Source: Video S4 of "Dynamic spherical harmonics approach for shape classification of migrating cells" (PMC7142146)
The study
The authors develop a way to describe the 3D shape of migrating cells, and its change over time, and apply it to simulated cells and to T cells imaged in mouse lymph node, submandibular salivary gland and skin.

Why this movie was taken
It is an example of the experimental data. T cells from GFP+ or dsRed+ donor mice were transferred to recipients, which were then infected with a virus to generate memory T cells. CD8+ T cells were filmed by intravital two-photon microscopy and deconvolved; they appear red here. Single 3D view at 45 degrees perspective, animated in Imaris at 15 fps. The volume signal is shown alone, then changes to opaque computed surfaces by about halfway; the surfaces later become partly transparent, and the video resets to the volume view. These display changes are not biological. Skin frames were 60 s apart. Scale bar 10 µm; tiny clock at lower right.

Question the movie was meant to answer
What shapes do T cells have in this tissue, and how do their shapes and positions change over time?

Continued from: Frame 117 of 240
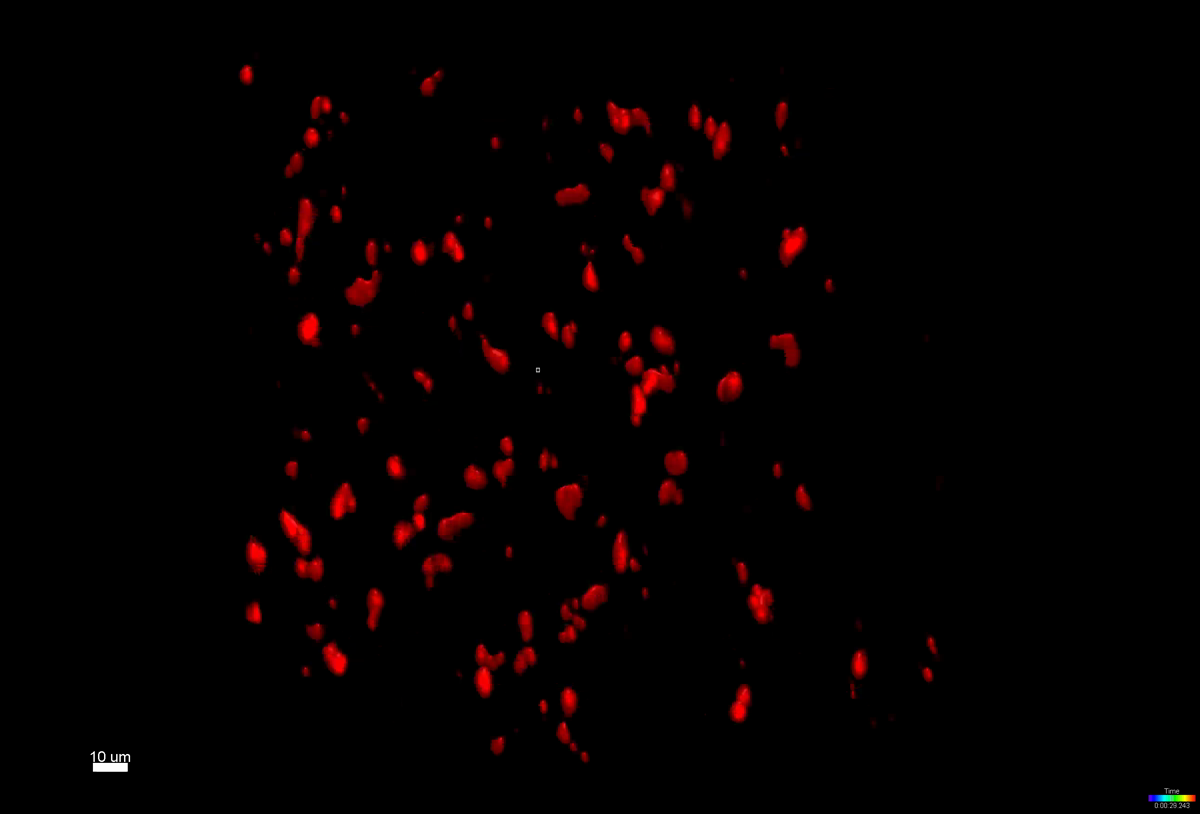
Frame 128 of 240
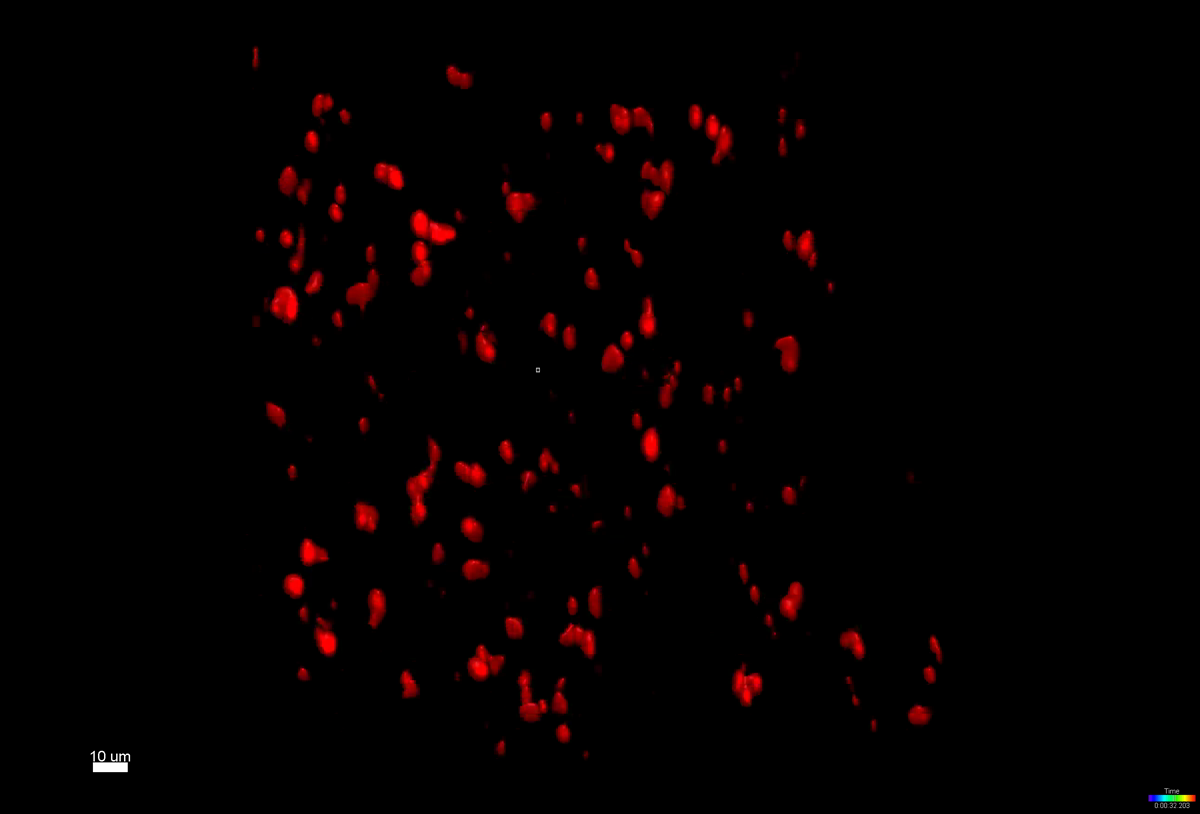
The migrating T cells move where their protrusions point, so thin processes seem to be working leading edges in at least some of them. The cell near the upper boundary continues about 9 µm in the direction of its process and becomes two-lobed. Above the centre, a bent rod-shaped cell rounds up while covering about 14 µm, then nearly stops and spreads into three lobes, perhaps probing for its next path with actin-driven protrusions.

Near the edge pair, a faint trace fills out into a round cell moving toward the anchored pair, probably as it enters the volume. The neighbouring cell moves off again while the thin material below stays behind, further weakening my leading-protrusion reading there.

Mobile cells also uncover sessile ones. Right of centre, a bright cell slides about 8 µm off its site and dims, exposing two small bodies that were there from the start. At the arch, the broad rounded body vanishes abruptly and leaves faint spots, favouring a second cell that lay over it. Below and left of centre, converging cells form a chain about 24 µm long, probably several cells in contact. The dim triangular cell regains corners without moving.

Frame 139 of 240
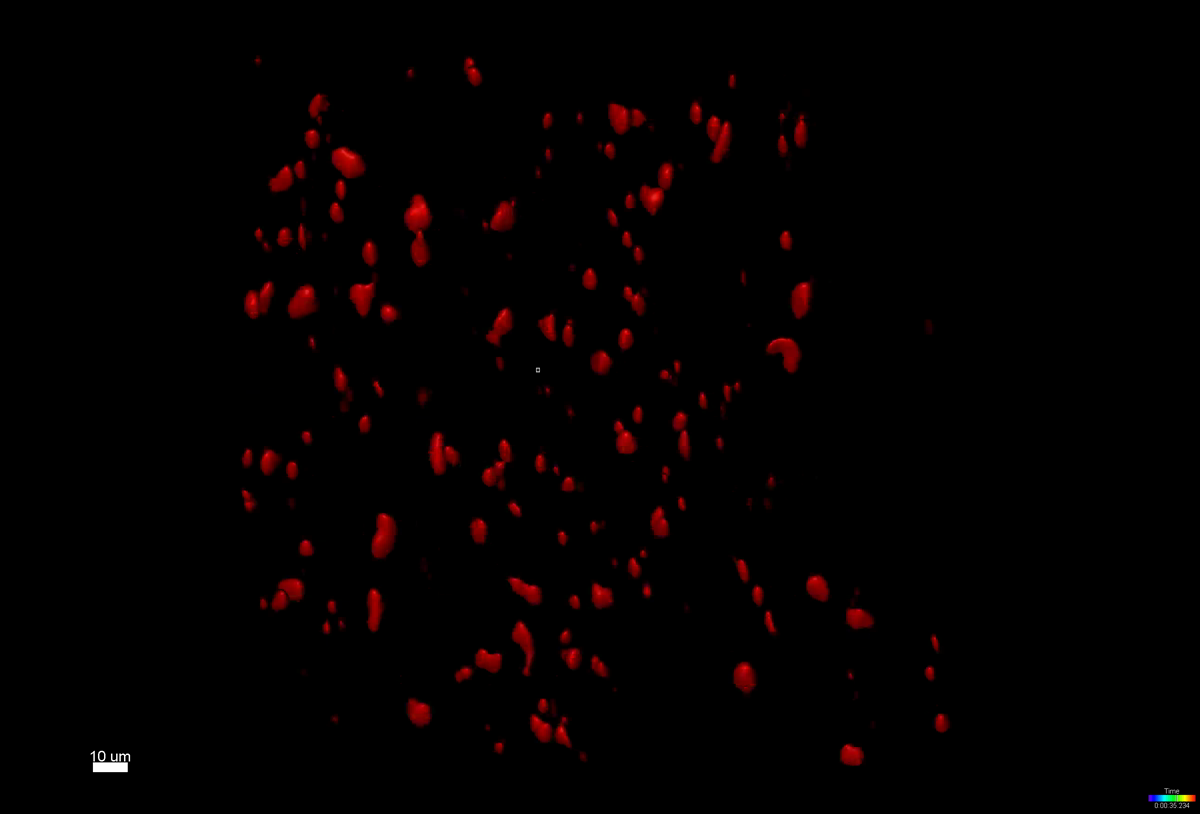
The T cells show how polarity gets resolved: a cell spreads several lobes, withdraws them and re-forms along one axis. The three-lobed cell above the centre does this almost in place, rounding up before it tapers to a point, as expected if competing actin-rich protrusions give way to one. The lobed cell along the lower right also rounds up without moving on.

Right of centre, one cell leaves its anchored neighbour and travels about 16 µm, over 5 µm per recorded step, or about 16 µm/min at an assumed 20 s. Just beyond its endpoint, a bean-shaped cell curls into a hook and keeps it while staying put, probably wrapped around an unlabelled obstacle. Near the lower centre, an oval cell appears to draw out a curved tail, though overlap is possible.

The long chain comes apart into separate bodies, supporting several cells in contact. The round cell moves about 6 µm nearer the edge pair, which remains anchored. The overall dimming and smoother outlines fit computed surfaces, not a change in the cells.

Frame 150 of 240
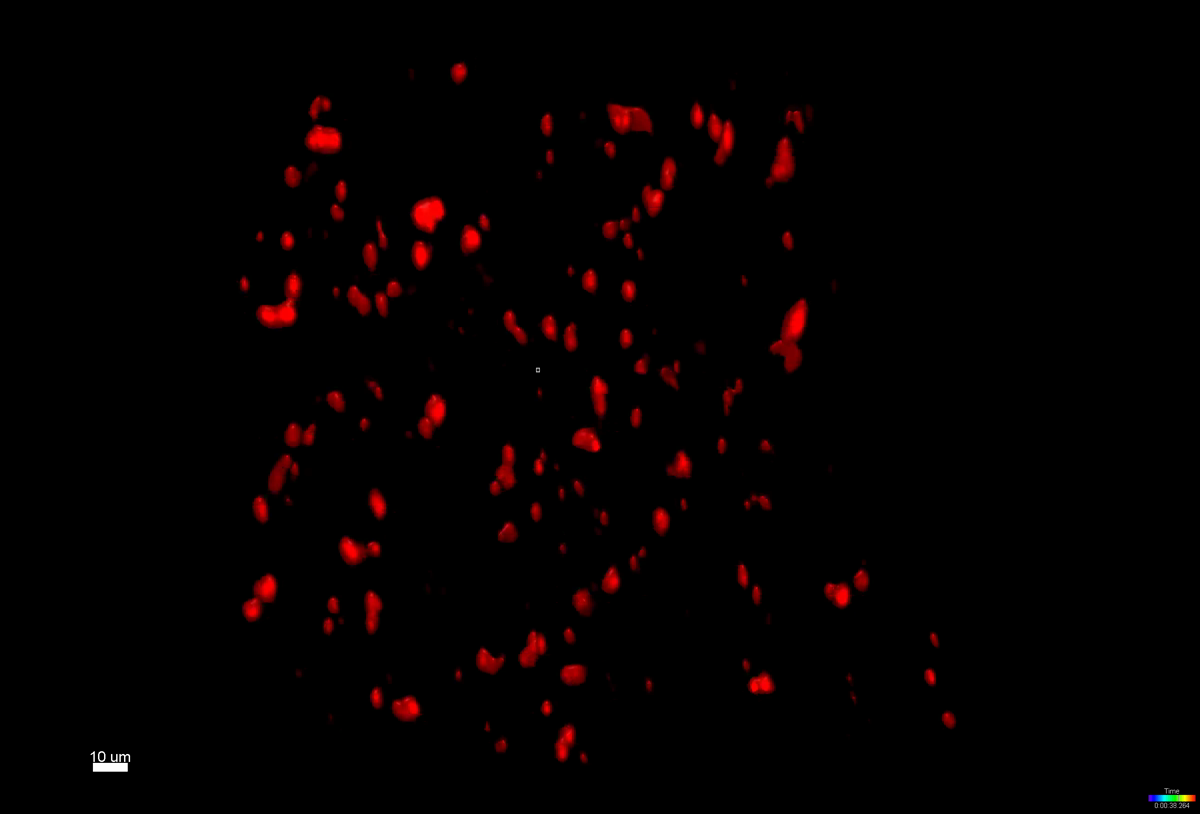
The migrating T cells again convert a protrusion into net travel. Just below and right of the centre, one cell extends a process to its left, then compacts about 11 µm that way, as expected when an actin-driven front holds and myosin pulls the body after it. A rounded neighbour first bends, then draws into an 11 µm rod as it advances a similar distance.

A branched cell in the upper left loses its points abruptly without moving far, consistent with protrusion withdrawal, though overlapping cells could contribute.

Contacts also turn over. At lower left, a long bright body becomes lobed and separates into cells about 15 µm apart, probably touching cells dispersing. On the right, a stretching cell reaches the hooked cell, which opens into a three-cornered shape; contact or overlap could explain this. A cell at the lower boundary shrinks away, probably leaving the volume.

The curved tail near the lower centre vanished, so it was transient or overlap. The edge pair remains anchored.

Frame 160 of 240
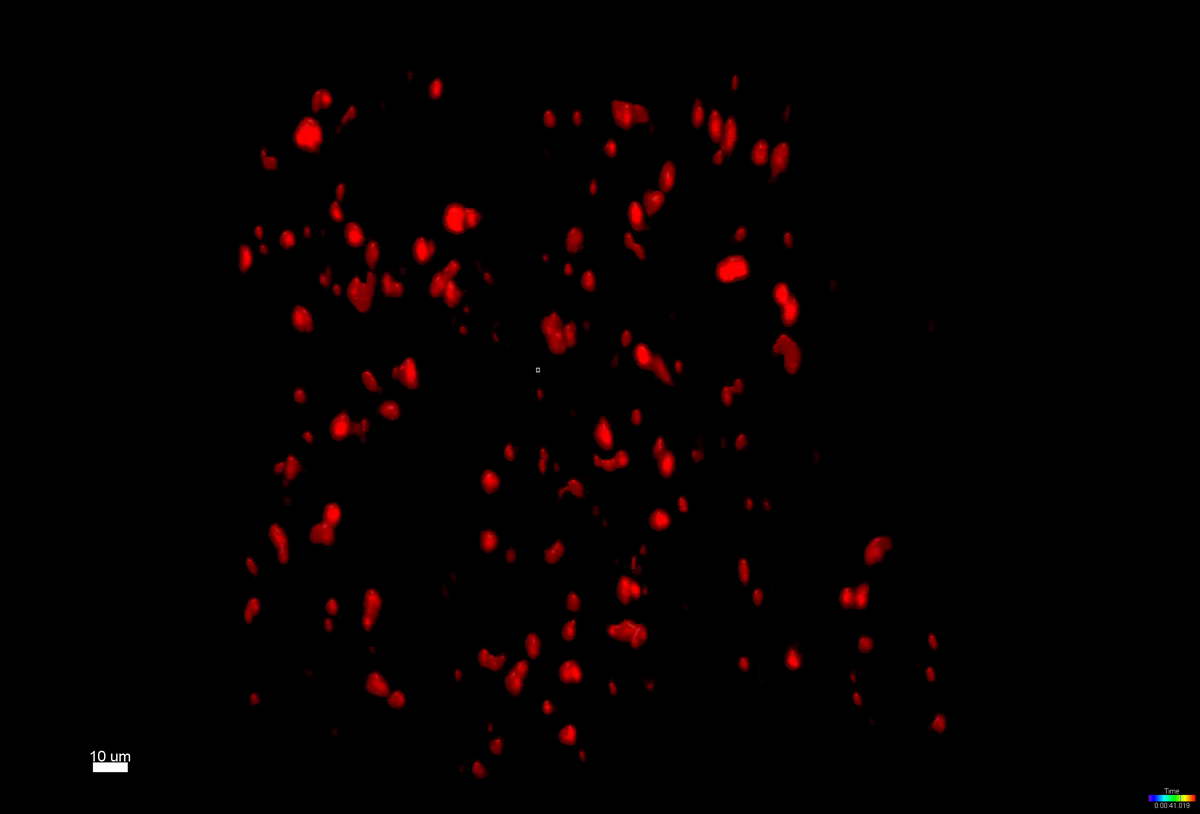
The T cells give their clearest sign yet of squeezing through narrow gaps. Left of centre, one cell is briefly pinched into two small lobes joined by a thin waist, then gathers beyond one of them as a single oval. This would fit the rear following the front through a tight pore, with myosin contraction pulling it in, although overlap could mimic the waist. A nearby cell advances about 13 µm, then slows with a tapered process trailing it or probing beside it.

In the upper left, a bright cell stretches along its path and travels about 9 µm, roughly 3 µm per recorded step, or 9 µm/min at an assumed 20 s.

Cells also seem to move in depth: right of centre, faint spots grow into a bright two-lobed body, while an oval at lower left shrinks and vanishes. A small body swells beside the thin material near the edge pair and becomes a separate rounded cell. Above the centre, a mobile cell closes on two bodies that have held their sites, and the three form a cluster. On the right, the hooked cell regains its curve as its neighbour draws away, so that contact was transient. The edge pair stays anchored.

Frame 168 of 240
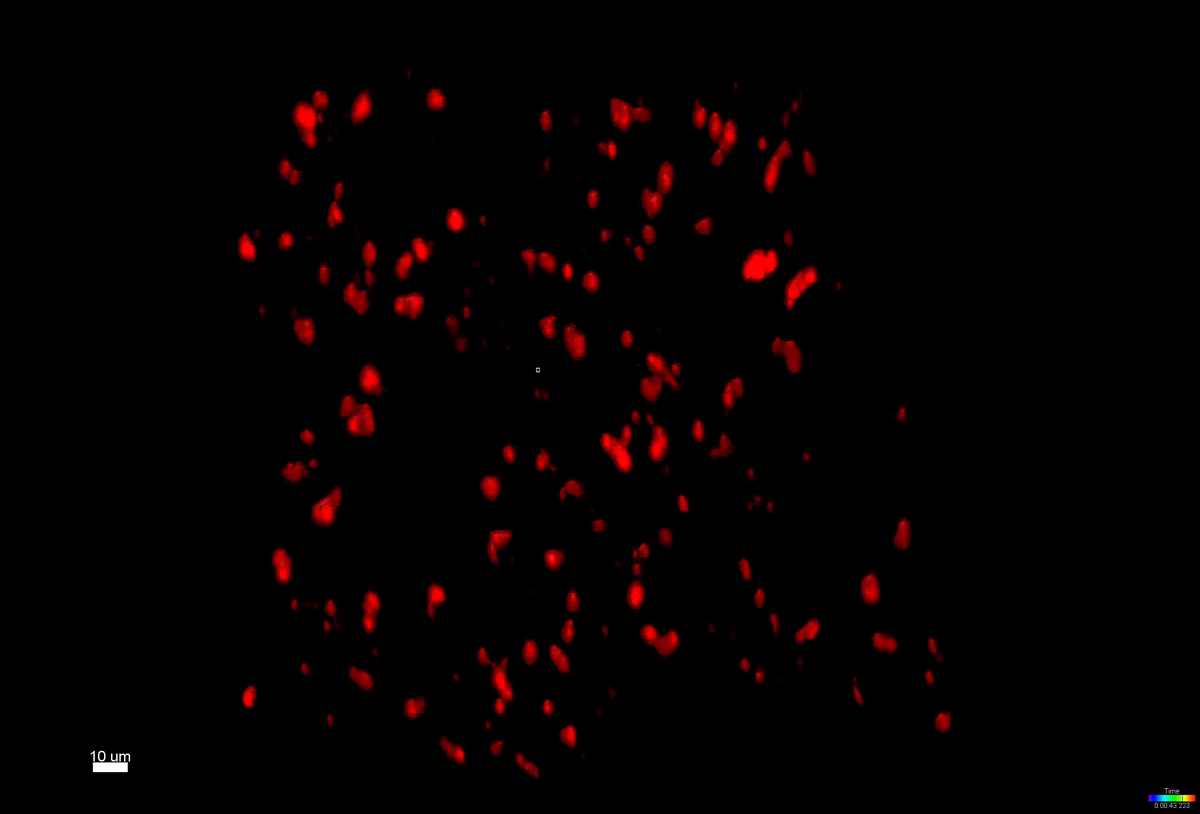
The migrating T cells extend forward and then draw in the rear. In the upper left, a bright round cell stretches, then gathers about 5 µm farther along; the narrow end behind it lies on the site of a small sessile body that it had covered, so this is probably that body being uncovered rather than a uropod. The brightest cell right of centre also lengthens before compacting about 8 µm nearer its two-lobed neighbour, which swings onto a new axis. Left of centre, another advances about 11 µm in two recorded steps, or about 16 µm/min at an assumed 20 s.

Other cells reshape nearly in place: an oval below and left of centre bends into a hook, perhaps around an unlabelled obstacle. The cluster above the centre becomes a U, then two bodies on the sites held before, so a mobile cell probably met two sessile ones only briefly.

The cell that emerged beside the thin material shifts about 6 µm toward the edge pair, while the material stays behind; that material is probably a separate cell or remnant. The edge pair remains anchored.

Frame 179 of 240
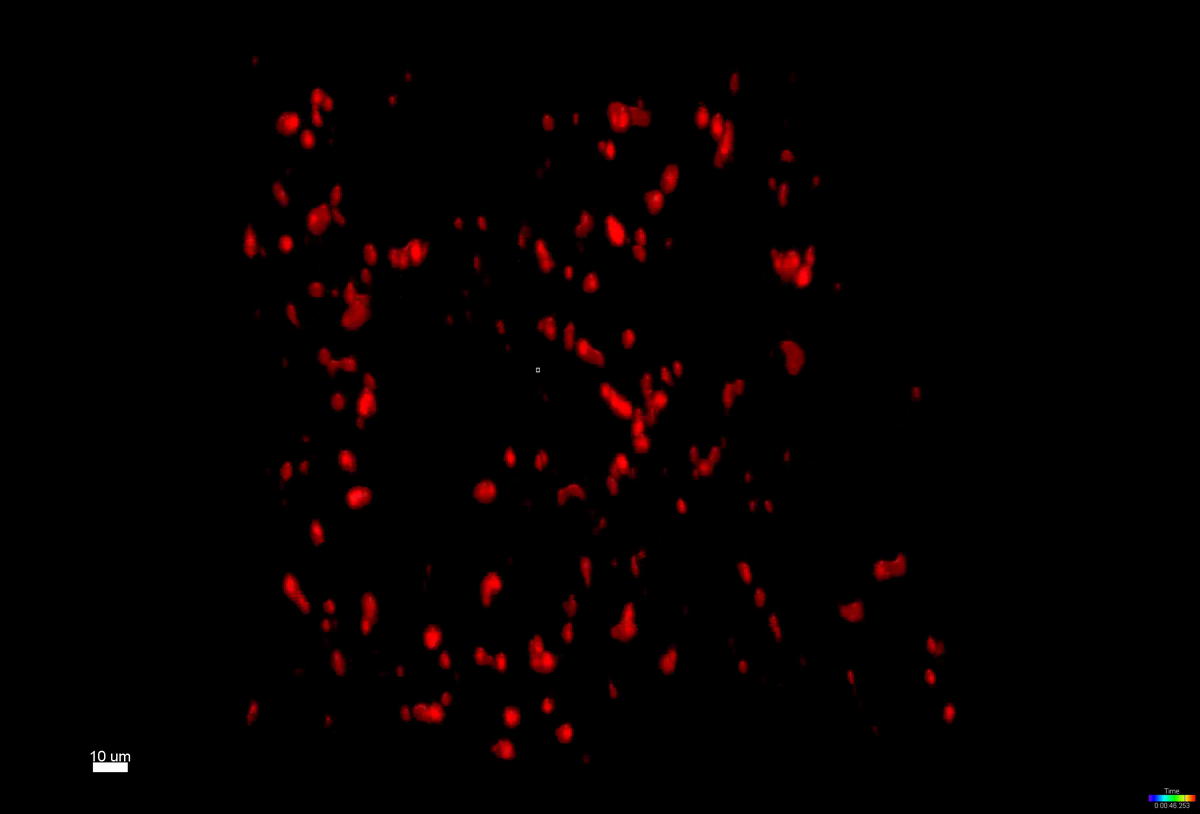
The migrating T cells again follow their protrusions, and several end up against neighbours. Left of centre, the bright cell with a tapered process thickens into two lobes, then gathers into an oval about 10 µm away in the direction of that process. Here the taper was a leading edge, consistent with actin pushing into a gap and myosin drawing the body after it.

The cell that emerged inward of the edge pair moves steadily about 14 µm, near 5 µm per recorded step, or 14 µm/min at an assumed 20 s, and appears to touch the still-anchored pair. The thin material stays behind, so it is very probably not this cell's tail. The brightest cell right of centre rounds up, then meets its two-lobed neighbour.

Below and right of centre, cells bunch into an arch, then a chain, from which a 13 µm rod emerges. These brief contacts could be chance crowding or shared paths. In the upper left, the bright cell draws clear of the small sessile body it had covered, and two other bright cells dim and vanish, probably leaving in depth.

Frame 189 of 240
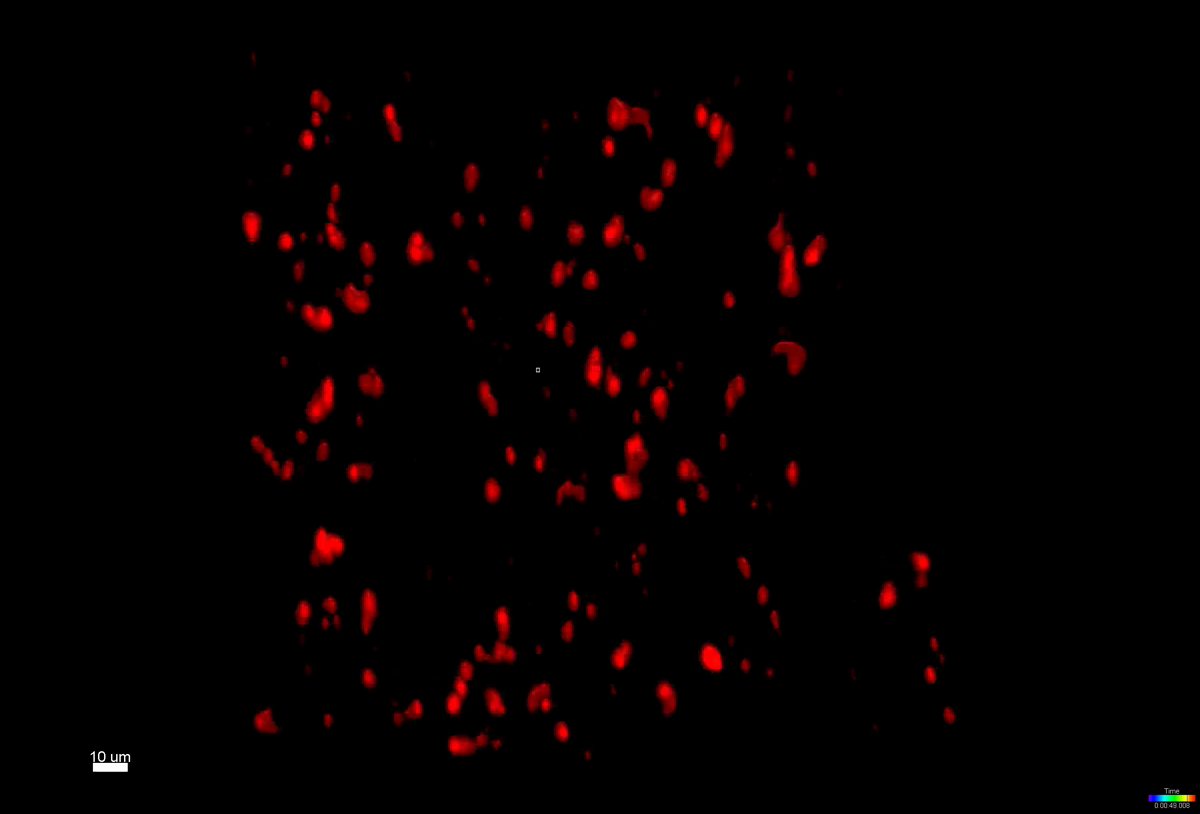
Two T cells inward of the edge pair crawl the same way, covering roughly 9–11 µm in three recorded steps, or 9–11 µm/min at an assumed 20 s. Their two-lobed or broad bodies compact along the way, consistent with myosin drawing in material behind an actin-driven front. Their parallel paths could reflect shared tissue structure, a common cue or chance. The edge pair stays anchored.

The crowd below and right of centre reshuffles. Its rod and a bent neighbour meet, then part as shorter cells, again favouring transient contact. A left-of-centre cell also moves about 10 µm, passing from hooked to three-cornered to rod-like.

The dim arch breaks up and re-forms at the same site, strengthening the idea of one sessile cell bridging two footholds. On the right, the hooked cell re-curves in place, probably around a fixed obstacle. A bright cell appears at lower right and grows, probably entering in depth, while one at upper left drifts outward and fades.

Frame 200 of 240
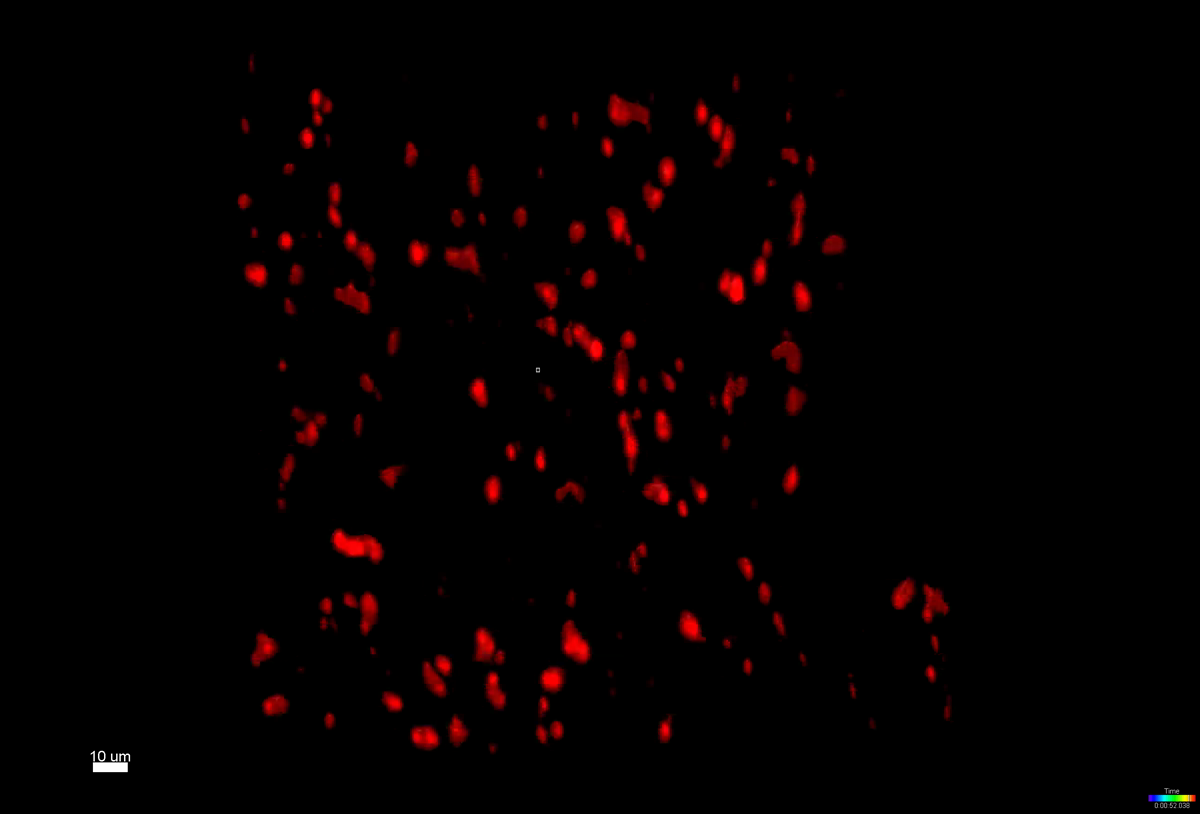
The migrating T cells go through stretch-and-compact strides, and one now shows front and rear clearly. The brightest cell at lower right lengthens to perhaps 18 µm, then gathers about 11 µm from its start with a thin tail pointing back along its path. This fits an actin-driven front holding while myosin hauls in a uropod, although a neighbour may add to the apparent length. To its left, another cell bends and becomes two-lobed over about 13 µm, over 4 µm per recorded step, or about 13 µm/min at an assumed 20 s.

Of the two cells inward of the edge pair, the upper one draws into a rod, then broadens into lobes against the still-anchored pair, perhaps braking or probing at that contact.

The bright three-lobed body at lower left straightens into a bent rod about 14 µm long with a smaller shift, either one cell repolarizing or touching cells realigning. Right of centre, two stacked bodies come apart, one as a long spindle. The arch and hooked cell remain in place.

